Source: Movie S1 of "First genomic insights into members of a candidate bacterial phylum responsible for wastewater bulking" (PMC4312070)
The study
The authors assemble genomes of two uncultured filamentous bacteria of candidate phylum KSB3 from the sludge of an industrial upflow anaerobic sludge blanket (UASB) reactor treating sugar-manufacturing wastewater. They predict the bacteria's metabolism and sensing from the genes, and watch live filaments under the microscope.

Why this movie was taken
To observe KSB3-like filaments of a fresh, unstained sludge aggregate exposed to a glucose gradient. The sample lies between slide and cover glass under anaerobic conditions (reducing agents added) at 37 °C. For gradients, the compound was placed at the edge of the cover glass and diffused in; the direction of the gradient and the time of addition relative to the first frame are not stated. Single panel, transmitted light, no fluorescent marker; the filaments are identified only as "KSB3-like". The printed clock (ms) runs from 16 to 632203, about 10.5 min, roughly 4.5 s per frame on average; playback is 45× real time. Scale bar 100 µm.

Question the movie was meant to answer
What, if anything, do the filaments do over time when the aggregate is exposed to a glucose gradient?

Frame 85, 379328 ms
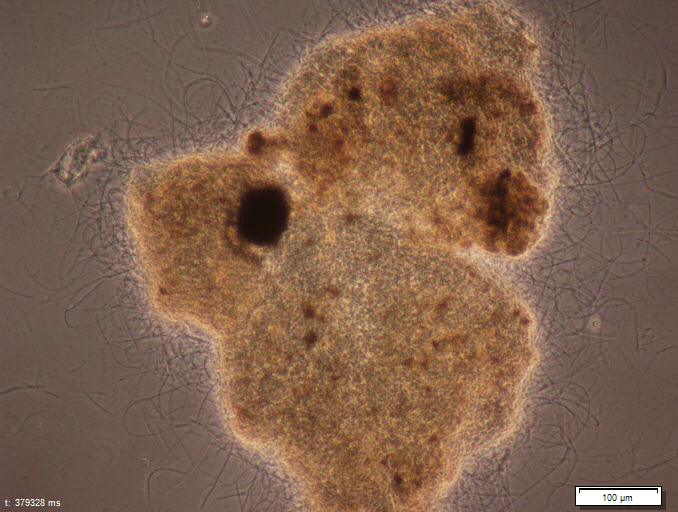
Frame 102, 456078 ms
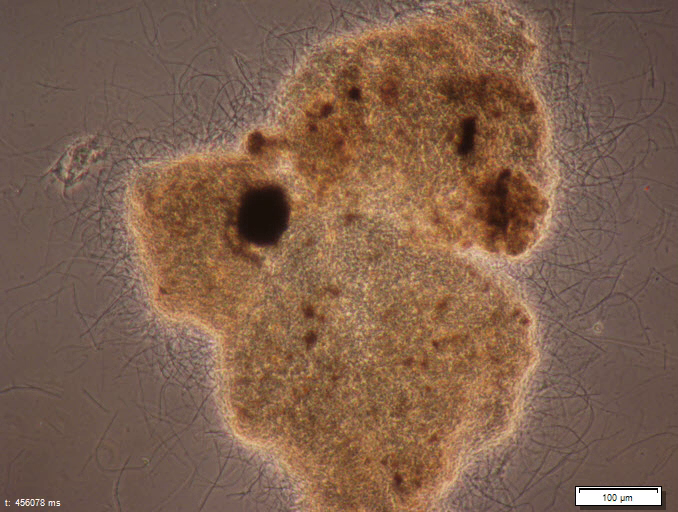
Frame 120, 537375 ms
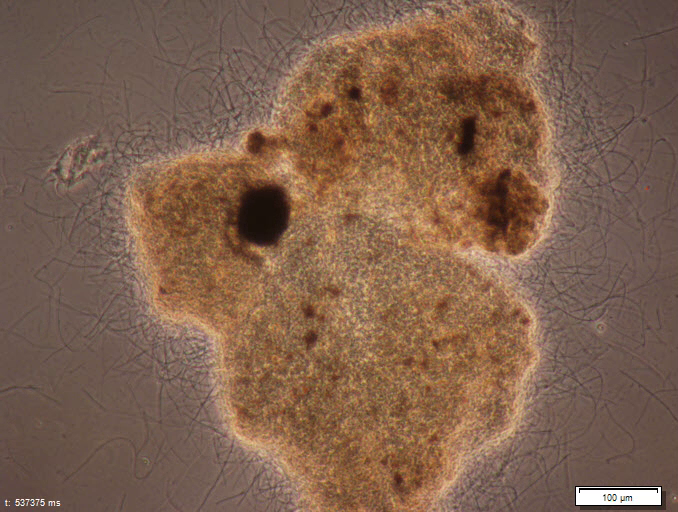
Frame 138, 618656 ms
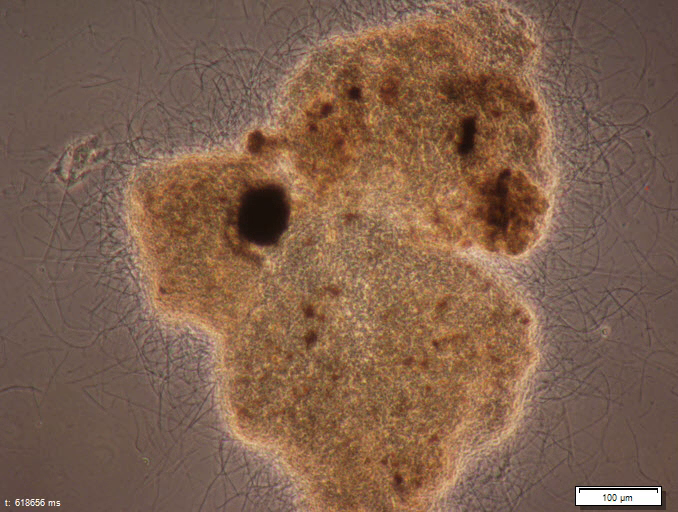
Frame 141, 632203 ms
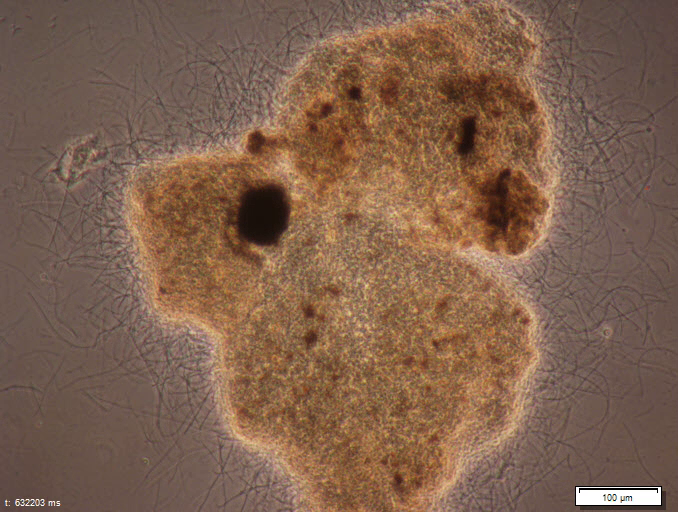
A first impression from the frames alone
Long filaments reverse as whole units and repeat excursions into the liquid. A filament of about 120 µm slid out about 100 µm, turned back, moved inward at about 3 µm/s, then went out again. Another of about 90 µm also went out and returned, and during its outward run its two ends moved together. Many cells along a chain must therefore change propulsion direction nearly together, or an end must dominate. Reversal is known in gliding cyanobacteria, but this anaerobic lineage is only distantly related, so the coordination may use different signals. Run-and-return could also sample glucose over distance. No bias in reversal is shown.

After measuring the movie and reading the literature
Sludge bulking filaments reverse as whole units
In one movie of anaerobic wastewater sludge, three thread-like chains of cells slide out of the clump, stop and slide back along their own length (five turns in all); in the one turn where both ends stay in view, the two ends switch direction between the same two frames.

What could not be tested comes first. There is no control movie, no known gradient direction, and no view of single cells, so cause and mechanism stay open. I followed three filaments because they turn; they make five turns, and this gives no frequency.

The reader's first case holds. A 122 µm filament slides out of the notch fringe at 2-3 µm/s, halts at frames 118-119, returns 67 µm at 3.0 µm/s, halts at 124-125 and leaves again for 111 µm. Its length matches before and after, and its inner tip is continuous, so it is one filament. The second case, about 87 µm long, moves out with both tips in step but returns only 31 µm, and its outer end is off-frame at the turn.

The cleanest case is new. On the left, a 47 µm filament travels about 115 µm outward, turns at 28, returns, and turns again at 34 with both tips in view: +10.6 and +9.9 µm in one interval, -9.3 and -9.9 µm in the next. This is the only one of five turns with both ends seen throughout.

Flow is a weaker explanation but not excluded everywhere. Tracked bodies near three of five turns do not reverse, and at a fourth a neighbour filament moves the opposite way (by eye). Against this, some drifting bodies move as fast as the filaments, the second filament is swept sideways late on, and my injected-spot control was missed.

The interpretation is partly supported. Ends that move together follow from a chain that hardly stretches; they do not show that many cells switch together. A dominant end is equally open, and contact may have triggered the first filament's second turn. Glucose sampling is untested.

The source paper reports gliding at 20-30 µm/min under sugar gradients. The text passages, Figs 1, 4 and 5 and the two supplements read do not mention reversal. The filaments followed here move at 83-180 µm/min by the printed clock; they may be the fast ones.

The nearest paper opened, PMC12286601, shows seconds-long whole-filament reversals in a cyanobacterium with cell tracking; cable bacteria also glide back and forth. What remains new is the behaviour in KSB3-like filaments, identified only through FISH of parallel samples. No paper in the searches describes it. A real, unreported behaviour, but a new case of a known kind.

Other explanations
1. Flow carries the filaments (about 0.1). For: drifting bodies of similar speed, sideways sweep of B, no drifting tracer at 2 of 5 turns. Against: asynchronous turns, motion along the axis, tracers at 3 of 5 turns do not reverse.
2. Two filaments swapped (about 0.03 for A, 0.1 for B; C's second turn is fully in view). Against, for A: equal length before and after and a continuous inner tip.
3. Contact or pulling triggers the turn (about 0.25 for A's second turn). For: A's inner tip is at the mat edge and its body is bent at 123-125. Against: A's first turn and C's turns are in more open liquid, though filaments lie nearby.
4. One end or a minority of cells pulls a passive chain. Not excluded; looks the same as coordinated switching at 4.5 s per frame.
5. Chemotactic sampling of glucose. Not testable; no bias shown.

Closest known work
Nearest: PMC12286601 (opened). Gliding cyanobacterium Fluctiforma: whole filaments reverse within seconds, about 1 µm/s, head and tail dwell times alike, cells tracked through a reversal. Same: rapid whole-filament reversal. Differs: phototroph, unrelated lineage, cell-level evidence and large counts.
PMC4284469 (opened): Phormidium moves back and forth with a 5-10 min period on agar.
PMC11499643 (opened): Oscillatoria lutea reverses at light edges without turning its body and so builds aggregates; cites Pfreundt 2023 on Trichodesmium (not opened).
PMC12449579 (opened): cable bacteria, non-photosynthetic, follow the same path back and forth over minutes.
PMC6390638 (opened): only repeats 'gliding motility' for KSB3.
PMC4312070 (source, opened).
Left as new: reversal in KSB3-like sludge filaments, and their speed.

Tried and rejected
Dot tracking as a flow test: the first peak tracker jumped onto filaments for both dark dots; a stricter linker recovered one dot and the stopped round cell; a third recovered the pale speck, the round cell and the dark dot, but missed an injected faint spot, so its negatives are not used. The kymograph for B was unreadable. Frame-to-frame change rises in the right strip (2.92 to 3.86) and left strip (1.86 to 2.76) but not inside the clump (2.91 to 2.85); it says nothing about reversal. Glucose bias and reversal frequency were not measurable.

